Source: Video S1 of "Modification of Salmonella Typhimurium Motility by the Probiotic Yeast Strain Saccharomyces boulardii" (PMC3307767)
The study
The authors infect human colonic T84 cells in culture with Salmonella enterica serovar Typhimurium (ST), with or without the probiotic yeast Saccharomyces boulardii. They film the bacteria by time-lapse video microscopy, follow individual bacteria by hand in ImageJ (MTrackJ), and measure invasion of the cells in separate assays.

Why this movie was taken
It shows the ST-alone condition, with no yeast or beads added, on a T84 monolayer, which the text describes as confluent. ST is the wild-type strain SL1344, grown without shaking to preserve flagella. Recording was made 60 min after infection. Single panel, phase contrast, 40× objective, grey levels only; there is no fluorescent marker. The file has 150 frames. The methods give an interval below 0.1 s between acquisitions, but the exact value for this movie is not stated and no clock is printed. Scale bar 10 µm (printed, lower right). Analysed bacteria were those moving in the plane of focus.

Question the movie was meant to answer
What can be seen of bacterial movement over a T84 monolayer, and can individual bacteria be followed there?

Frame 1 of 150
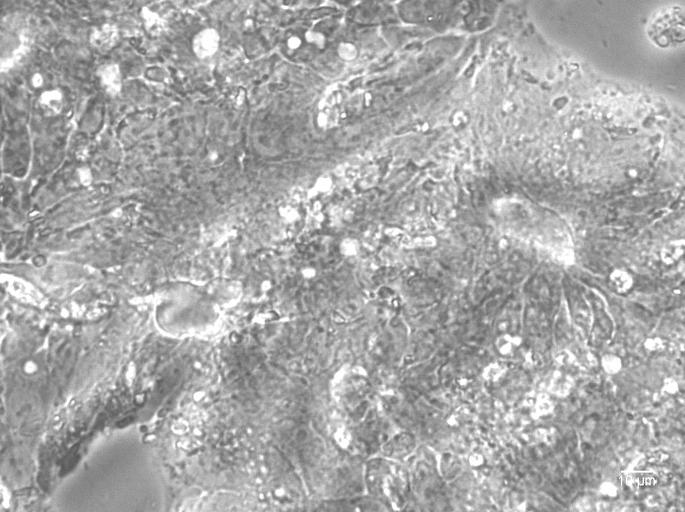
The system is a human colonic epithelium, T84 cells, sharing its medium with *Salmonella* Typhimurium an hour after infection. *Salmonella* is a rod about 2 µm long, driven by rotating flagella. In other work, swimmers meeting a surface tend to be held close to it and skim along it, which helps them find sites to dock. The type III secretion system then injects effectors that make the host membrane ruffle and engulf the bacterium. With no yeast present, this movie probes the baseline: how bacteria move over the host surface, and whether one can be followed.

The epithelium is mostly a continuous sheet, with cell borders visible as thin lines and many cells holding granules and refractile, probably vacuolar, bodies. It is not fully closed: two smooth cell-free gaps interrupt it, and a rounded, granular cell, probably detached or loosely attached, sits in one. Without an uninfected control, I cannot blame infection for the gaps, vacuoles or rounding.

The bacteria cannot be identified securely in this still, because host granules match them in size and contrast. A few small dark specks over the upper gap are candidates. Displacement between frames will have to separate swimmers from organelles, and neither swimming nor invasion is shown yet.

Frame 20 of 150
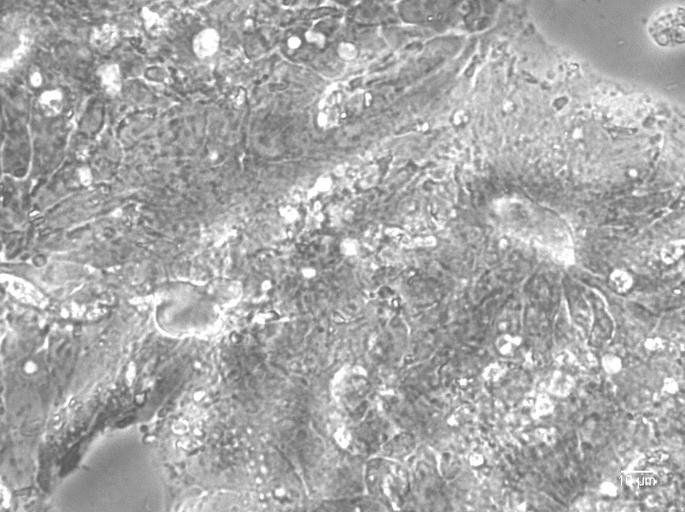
Free *Salmonella* already swim over the upper cell-free gap while the epithelium holds still, as expected from the two timescales. One small rod-like body can be followed in consecutive frames from about frame 13, when it leaves the gap's cell margin, until frame 20, when it is almost across. It covers roughly 2.3 µm per frame. With under 0.1 s between frames, that is at least about 23 µm/s. Flagella drive this species at 25-55 µm/s in other work [PMC3406100], and diffusion would move such a body only about 1 µm in that time, so swimming is the likely cause.

A second short rod, about 2 µm long, sits against the darkly granular cell at the edge of the lower gap in every frame. It changes its angle but hardly its place, so it is probably a bacterium held at the cell margin. Swimmers do stop at obstacles on cell layers in other work [PMC3406100], but debris is not excluded.

The T84 borders, vacuoles and gap edges keep their places. The rounded cell's interior looks slightly different, so its contents or its tilt probably changed. No ruffling or entry is visible.

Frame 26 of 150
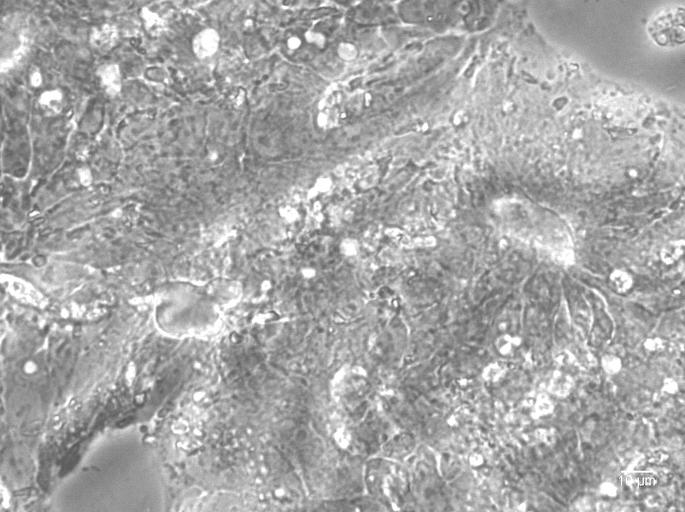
A second bacterium swims off the cells into the one held at the edge of the lower gap. From about frame 11 a faint body can be traced across the granular cell toward this edge at roughly 1 µm per frame, at least about 10 µm/s. At frames 21-22 it lies in line with the held rod, and at frames 23-25 the two overlap. By frame 26 there are two short rods nearly end to end, one still at the cell edge and one moving out over the gap. Because they merge at frame 24, I cannot tell which one leaves. Nor can I tell whether the contact does anything more than deflect the newcomer.

The body's steady approach over a motionless cell favours its own swimming over drift. Over the upper gap, another dark rod appears near the cell margin at frames 24-26 and is already moving toward the cells.

The T84 sheet stays fixed, including the granule-rich band at its centre, which supports reading those granules as host material. No bacterium is seen entering a cell.

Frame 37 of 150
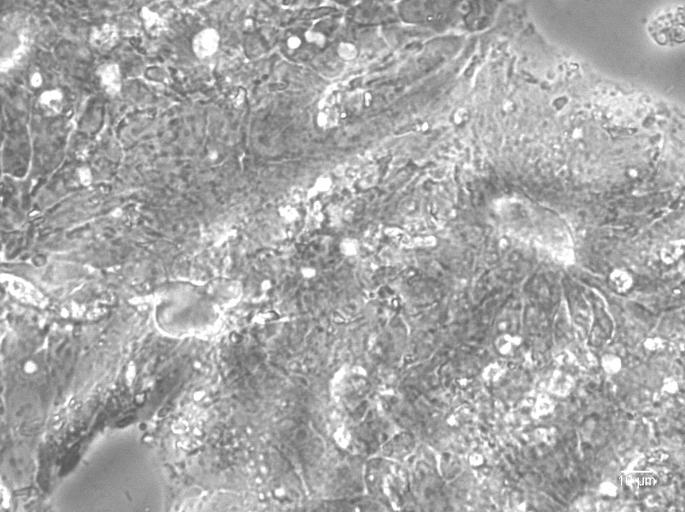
The *Salmonella* that left the cell edge swims across the lower gap, and it can be followed in every frame. From frame 26 to 37 it travels about 12 µm along a gently bending path, its long axis swinging from frame to frame. That is roughly 1.1 µm per frame, at least about 11 µm/s, well beyond diffusion. The other rod stays at the cell edge throughout, turning from rod to dot and back without travelling. One body that stays beside one that leaves is hard to explain by flow, and suggests the stationary one is held.

More swimmers are traceable. One runs from the upper gap out over the T84 cells until about frame 33, at nearly 3 µm per frame. Another covers some 16 µm straight to the rounded cell between frames 29 and 35 and is lost over its granules. In other work, near-surface swimmers stop and dock preferentially at rounded cells [PMC3406100], but I cannot see whether this one stops.

The T84 sheet keeps its borders, gap edges and central granule band. I see no ruffling or entry.

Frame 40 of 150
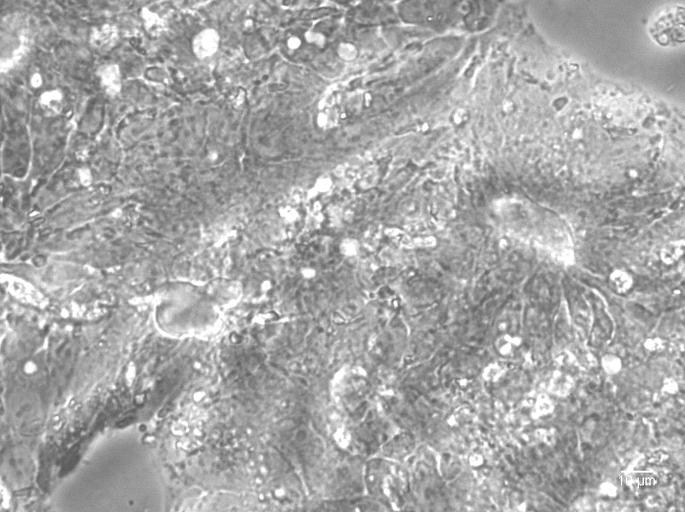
The *Salmonella* crossing the lower gap tips out of the focal plane and slows. It is a slanted rod at frames 37 and 38, shorter at frame 39, and a compact dark dot by frame 40, about 2 µm further along the track it has kept since leaving the cell edge. A rod seen end-on would look like this. Its in-plane progress falls to about 0.7 µm per frame from roughly 1.1, as expected if it is now tumbling or swimming partly up or down. The tipping alone is not proof of propulsion, because a passive rod can also turn end-on within a few frames, but the long run before it points to a swimmer.

The rod held at the cell edge remains in place, so within one gap a travelling and a stationary body can be compared directly.

The T84 sheet, including its granule-rich centre, stays fixed, with no ruffling or entry.

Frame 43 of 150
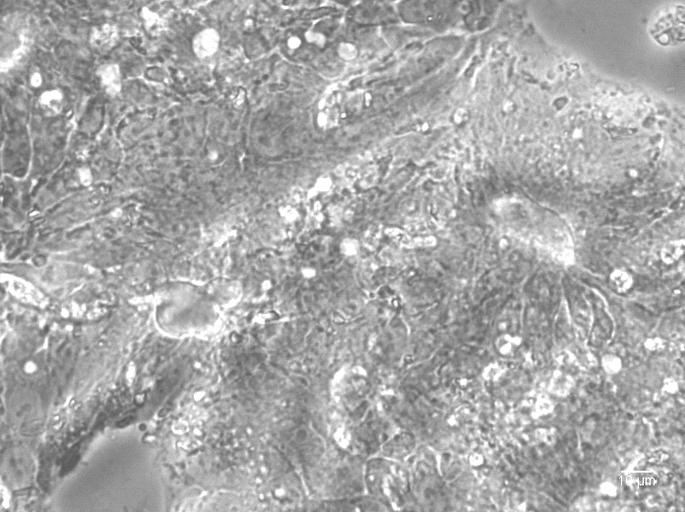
The *Salmonella* over the lower gap comes back into the focal plane on a new heading. The end-on dot of frame 40 is a slanted rod at frame 41, and at frames 42 and 43 the rod lies at the edge of the field, partly cut off. It has shifted only about 3 µm in three intervals, while its axis swings sharply from one frame to the next. A tumble, in which flagellar motors briefly reverse and the cell reorients before running again, is my best guess. Brownian turning during a pause is also possible, and flagella cannot be seen here.

Such end-on views explain why in-plane tracking can lose a bacterium for a frame or two without its having left.

The other rod keeps its place at the cell edge. The T84 sheet, including its granule-rich centre, shows no displacement or ruffling.

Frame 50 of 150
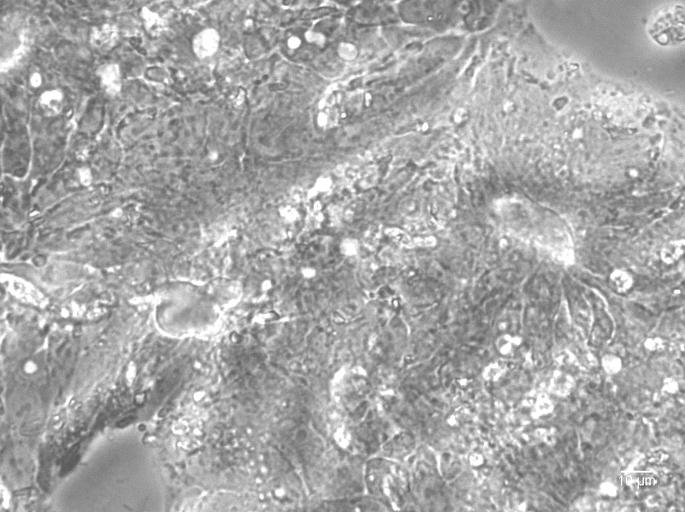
A second *Salmonella* swims into the lower gap from the cells on its far side. It enters at frame 44 and can be followed to frame 50, covering about 10 µm at roughly 1.7 µm per frame, at least about 17 µm/s. The bacterium that reached the field's edge stays there, mostly cut off by it, showing as a dot at frame 48 and a rod again by frame 50. One moves fast while the other lingers in the same fluid, so flow is a poor explanation for either.

Swimming is also detectable over the epithelium once the fixed texture is discounted. A faint rod passes over the T84 cells beside the central granule band from about frame 46, at nearly 2 µm per frame, and by frame 50 lies about 5 µm from a refractile body on a cell border. Over the upper gap, another body passes below the rounded cell.

The refractile bodies, granules and cell borders keep their arrangement, so they are host or attached material rather than swimmers. I see no ruffling or entry.

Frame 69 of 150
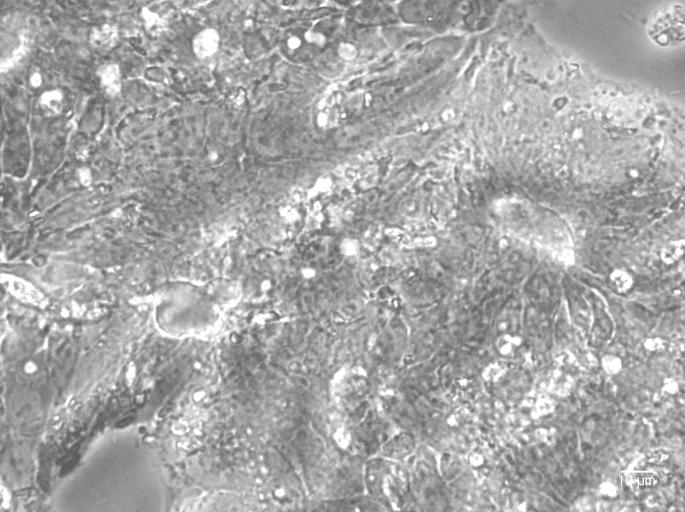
Several *Salmonella* now cross both gaps at once, in different directions. In the lower gap, the body that had lingered at the field's edge sets off at frame 51-52, shows end-on at frame 54, and runs about 16 µm to the opposite margin by frame 69. The second one leaves over the dark cell by frame 60, at about 2.6 µm per frame, and a third skirts the bright gap edge. Two more leave the upper gap one behind the other. Opposed paths in one field are strong evidence for swimming rather than flow.

A refractile body on a T84 border also moves, the first clear displacement in the sheet. It is about 4 µm across and made of a few bright granules. A small bright body appears beside it at frames 57-59. The refractile body then begins to turn at about frame 61 and rolls roughly 4 µm along the border between frames 63 and 69. That is at least about 6 µm/s, well above the roughly 1 µm/s usual for motor-driven vesicles in other cells. Loose debris or a shed vesicle, nudged by a bacterium, is my best guess, but the small body is too indistinct to identify. The rod seen earlier near it swims straight on over the cells.

The rest of the sheet stays still, with no ruffling or entry.

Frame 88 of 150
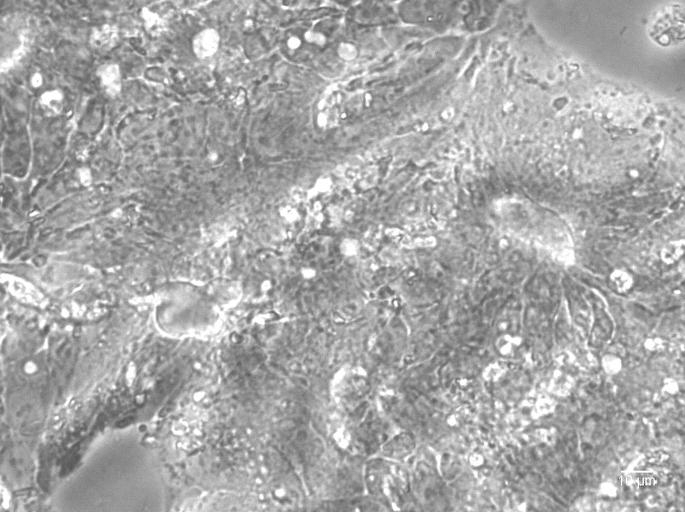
A *Salmonella* leaves the rounded cell's edge and loops back toward it. A dark rod about 2-3 µm long emerges beside the rounded cell at frames 77-78, swims away over the upper gap at about 1.2 µm per frame, at least about 12 µm/s, and curves round by frame 87. At frame 88 it points and moves back toward the cell. Curved runs are common for bacteria swimming close to a surface in other work, so it may be hugging the substrate in the gap.

Other swimmers are faster. One crosses the upper gap almost straight from frame 78 and continues over the T84 cells to frame 88 at nearly 3 µm per frame, at least about 29 µm/s. One crosses the lower gap in frames 73-78 at about 3.4 µm per frame. Speeds here evidently differ several-fold between individuals.

The displaced refractile body creeps slightly further until about frame 73, then rests beside the same T84 border, so it is probably caught there. The central granules and cell borders stay fixed, and I see no ruffling or entry.

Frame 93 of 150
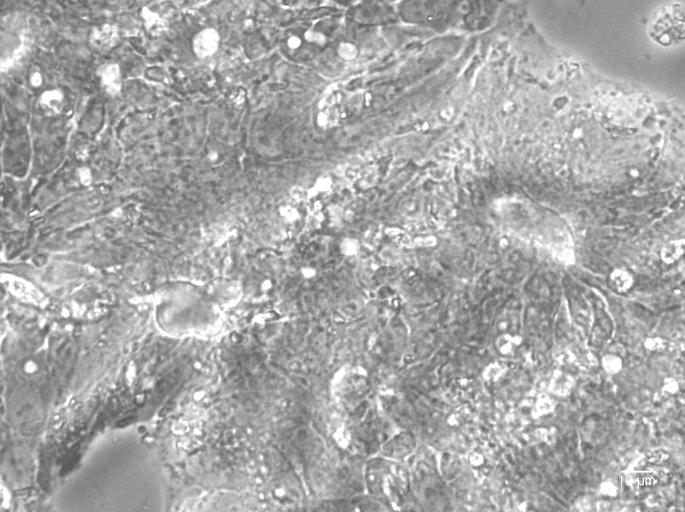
The *Salmonella* that looped over the upper gap returns to the rounded cell: between frames 88 and 89 it moves about 4 µm toward it, and at frame 90 it is lost at that cell's margin. Rounded cells are favoured stopping and docking sites in other work [PMC3406100], so a visit like this is expected of a surface swimmer, but the cell's granules hide whether it stops, passes over or slips beneath.

Another rod follows almost at once. It comes in from the field's edge at frame 89 and by frame 93 is passing beside the rounded cell at about 2.5 µm per frame, so the gap is not empty. Over the epithelium, a third can be followed in consecutive frames from 89 to 93, running about 11 µm across the T84 cells toward the refractile body displaced earlier. Bacteria can therefore be tracked over the cells themselves when the fixed texture is discounted.

The central granules, cell borders and refractile body keep their places. No ruffling or entry is visible.

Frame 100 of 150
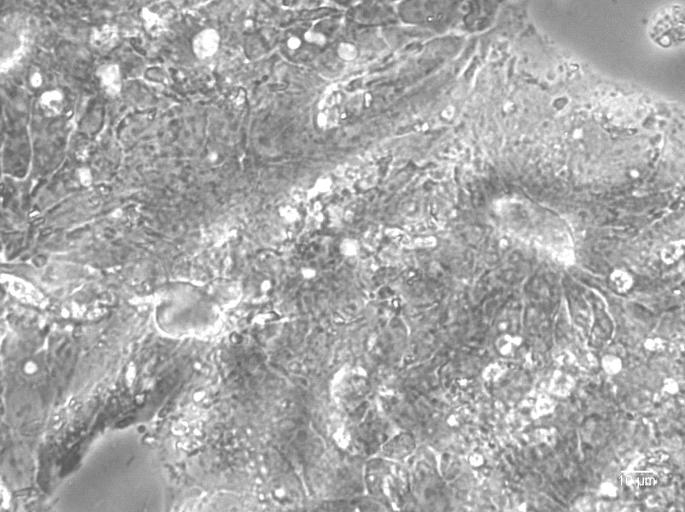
*Salmonella* traverse the upper gap on crossing courses. One skirts the rounded cell and leaves the field by frame 99 at about 2.7 µm per frame. Another enters at frame 93 and covers about 12 µm to the opposite cell margin by frame 100, where it meets a third coming off the cells. Each is seen in nearly every frame, and their different headings rule against flow.

Over the epithelium, the rod heading for the displaced refractile body reaches its margin by frame 96 and is then lost from view. The refractile body does not move, so contact with a swimmer, if it occurred, does not always shift it. By now it may be stuck.

In the lower gap, a *Salmonella* enters from its margin at frame 96, first as an end-on dot and then as a rod. It moves about 2.4 µm per frame at first, but from frame 98 to 100 only about 0.7 µm per frame. A swimmer slowing or turning near the surface would do this.

The T84 sheet stays still, with no ruffling or entry.

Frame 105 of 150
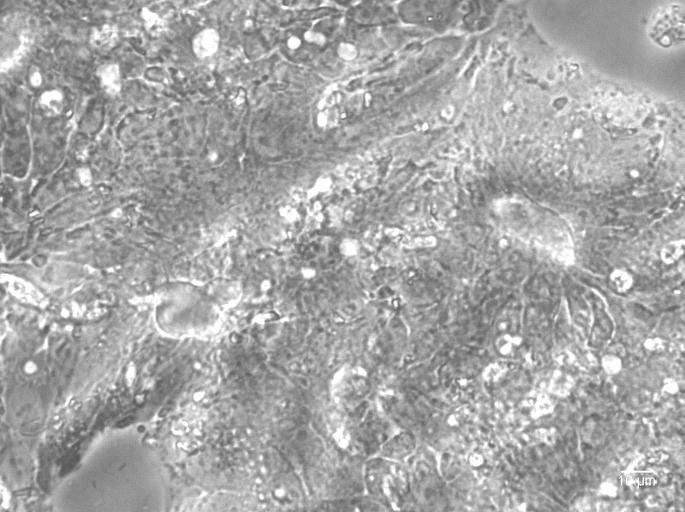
The *Salmonella* that entered the lower gap continues across it slowly, in view in every frame. It moves about 3 µm net between frames 100 and 105, at least about 6 µm/s, with its slant changing from frame to frame. Over so short a stretch this is slow for a free swimmer but fast for diffusion alone, so weak or frequently interrupted swimming is my best guess. At frames 104-105 a second rod rises into focus lower in the gap and heads for the dark cell at its edge.

At the margin of the upper gap, the two bodies that met at frame 100 part. One leaves the field by frames 102-103. The other stays within about 1-2 µm of the cell edge to frame 105. Stops of 0.3 s or more, usually at obstacles and often followed by further swimming, are a known stage of *Salmonella* surface scanning in other work [PMC3406100]. This could be such a stop, though it lasts under about 0.5 s here.

The T84 borders, central granules and refractile body keep their positions. I see no ruffling or entry.

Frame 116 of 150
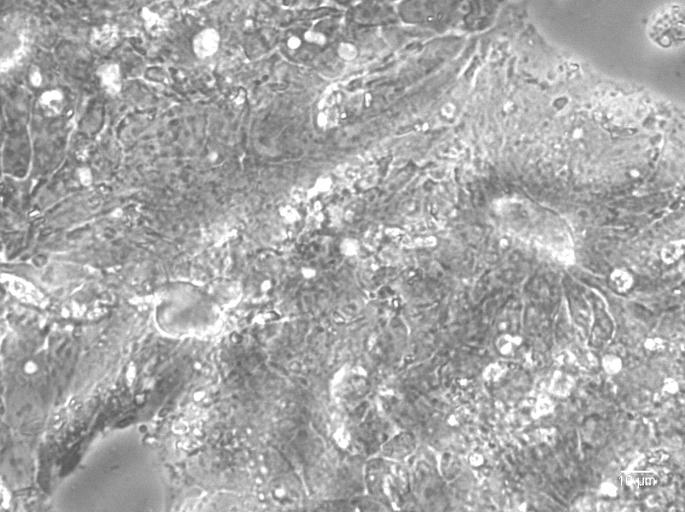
A *Salmonella* swims up to the dark T84 cell and stops at the gap's edge. The second rod in the lower gap reaches that edge by frames 107-108, beside a mark at the site where a rod was held at the start of the movie. It then runs along the edge for about 8 µm and halts at frame 113. From then to frame 116 it does not shift by more than about 0.3 µm. In other work, swimmers scanning a cell layer stop at raised obstacles, some reversibly and some docking for good [PMC3406100], and a cell edge beside bare substrate is such an obstacle. These frames cannot say which kind of stop this is.

The slower rod stays in view. It shows end-on at frame 107 and shifts only about 2 µm net by frame 116 while its axis swings widely, so it now looks closer to a non-swimming rod than to a free swimmer.

Over the upper gap, swimmers leave by the field's edge up to about frame 113, and others appear near the rounded cell from frame 113.

The T84 sheet is unchanged, including the refractile body. I see no ruffling or entry.

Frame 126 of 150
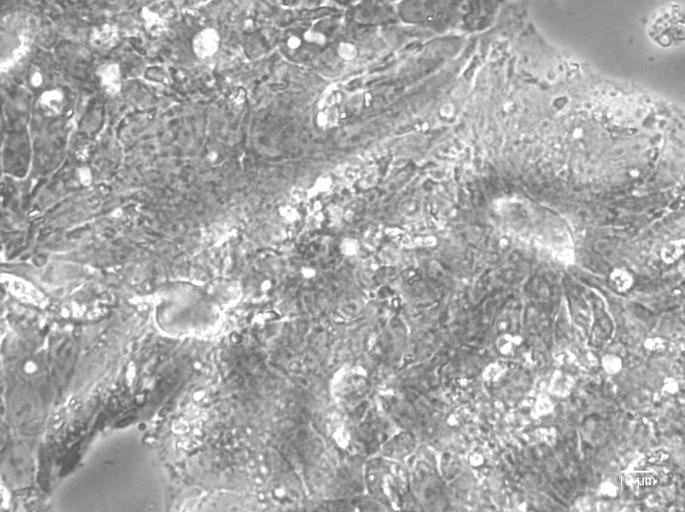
The *Salmonella* stopped at the lower gap's edge stays there, while others keep swimming. Over these ten intervals, under about 1 s, it holds within about 0.3 µm, so it is held at the cell margin rather than hovering. The slow rod beside it moves only about 2 µm net and swings about its centre. That is within reach of Brownian motion plus the slow drift of suspended material.

The upper gap is busy. One rod leaves the cell margin and runs out of the field in frames 119-125. One crosses below the rounded cell in frames 117-124 at about 2.4 µm per frame. A third enters beside the rounded cell at frame 123 at about 3.5 µm per frame, at least about 35 µm/s. A small dark body travels the opposite way to the second at only about 1.1 µm per frame, and the two pass each other around frames 122-123. Opposite courses and a threefold range of speed in one place show that each body moves on its own.

The T84 borders, central granules and refractile body keep their arrangement. I see no ruffling or entry.

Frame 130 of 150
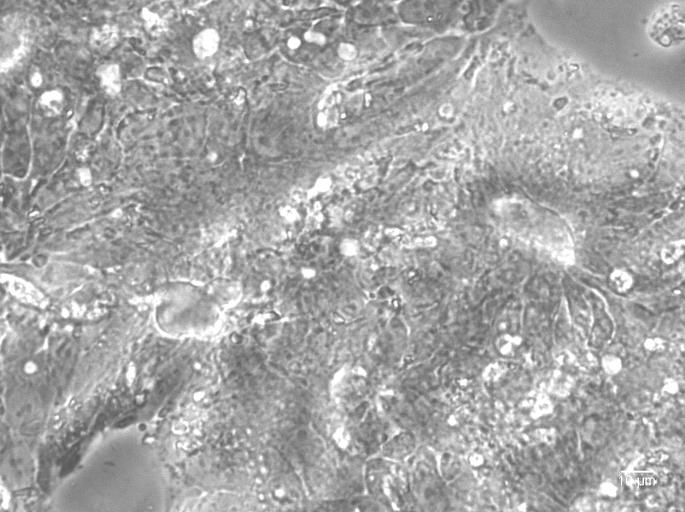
Two *Salmonella*-like bodies cross the upper gap at very different speeds. One passes the rounded cell and crosses toward the T84 margin by frame 129 at about 3.5 µm per frame, at least about 35 µm/s, a full flagellar run. The small dark body seen at frame 126 moves only about 4-5 µm by frame 130, about 1.1 µm per frame. It can be followed through every frame, so this is one body on one path. At over 10 µm/s it is still far beyond diffusion, though too small to show a clear rod, perhaps because it swims partly end-on.

In the lower gap, the rod stopped at the cell edge holds its place, and the slow rod nearby shifts only about 0.3 µm while turning. Travelling, stopped and nearly still bacteria are thus probably present together.

The T84 borders, vacuoles and granules hold their arrangement, and I see no ruffling or entry.

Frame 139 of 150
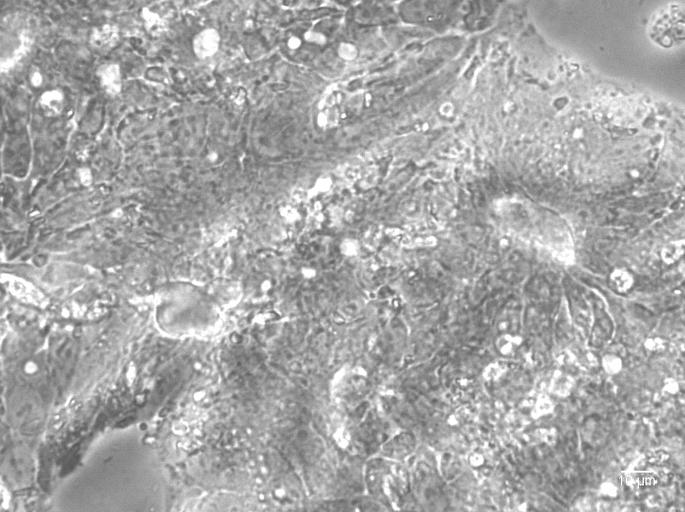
The *Salmonella* stopped at the lower gap's edge takes off again. It is still at its site at frame 130. At frame 131 it has left, and through frames 132-133 it runs across the gap at about 3 µm per frame, at least about 30 µm/s, and disappears over the cells beyond. After some 17 intervals at rest, under about 1.8 s, this was a reversible stop and not docking. In other work such stop-and-go contact lets *Salmonella* sample the host surface before it commits [PMC3406100].

The slow rod nearby stays behind, shifting about 1 µm while its slant changes, as Brownian motion or a loose attachment would allow. A mark at the dark cell's edge also stays.

Over the upper gap, the small slow body keeps moving away from the rounded cell, about 10 µm in nine intervals. A rod seen just out of focus crosses its path in frames 133-138, running outward.

The T84 borders, central granules and refractile body are in place, and I see no ruffling or entry.

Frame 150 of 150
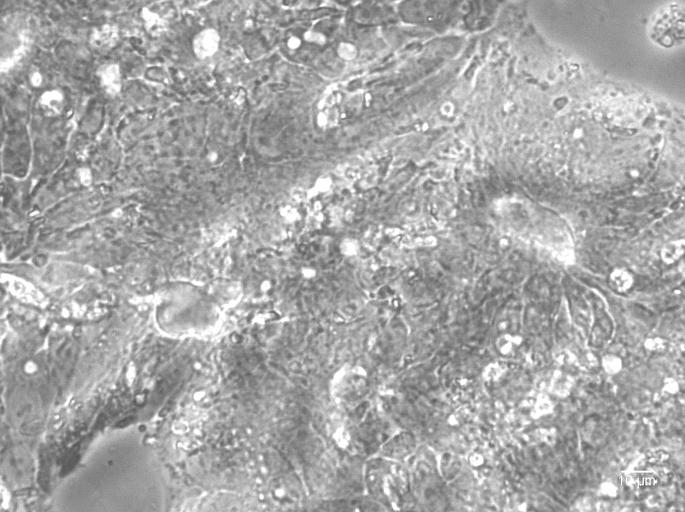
*Salmonella* swim over the upper gap to the end on several headings at once. One enters near the rounded cell at frame 140 and reaches the T84 margin by frame 146 at about 3.4 µm per frame. Another leaves the opposite way in frames 142-147. A third sets off from the gap's edge, and the small slow body carries on, now traced over all the frames since 116.

In the lower gap, the lingering rod turns end-on at frame 150 only about 1 µm from where it lay at frame 139. Brownian turning or a loose attachment explains this, so it is probably non-motile or held. A mark also remains at the dark cell's edge.

The T84 borders, central granules and displaced refractile body stay in place, and I see no ruffling or entry.

Over the whole movie, under about 15 s, bacteria can be followed individually, for about 5-35 frames, most easily over the gaps and more faintly over the cells. They run, turn end-on, and stop at cell edges, and one stop ends in a take-off. Invasion is not tested here.

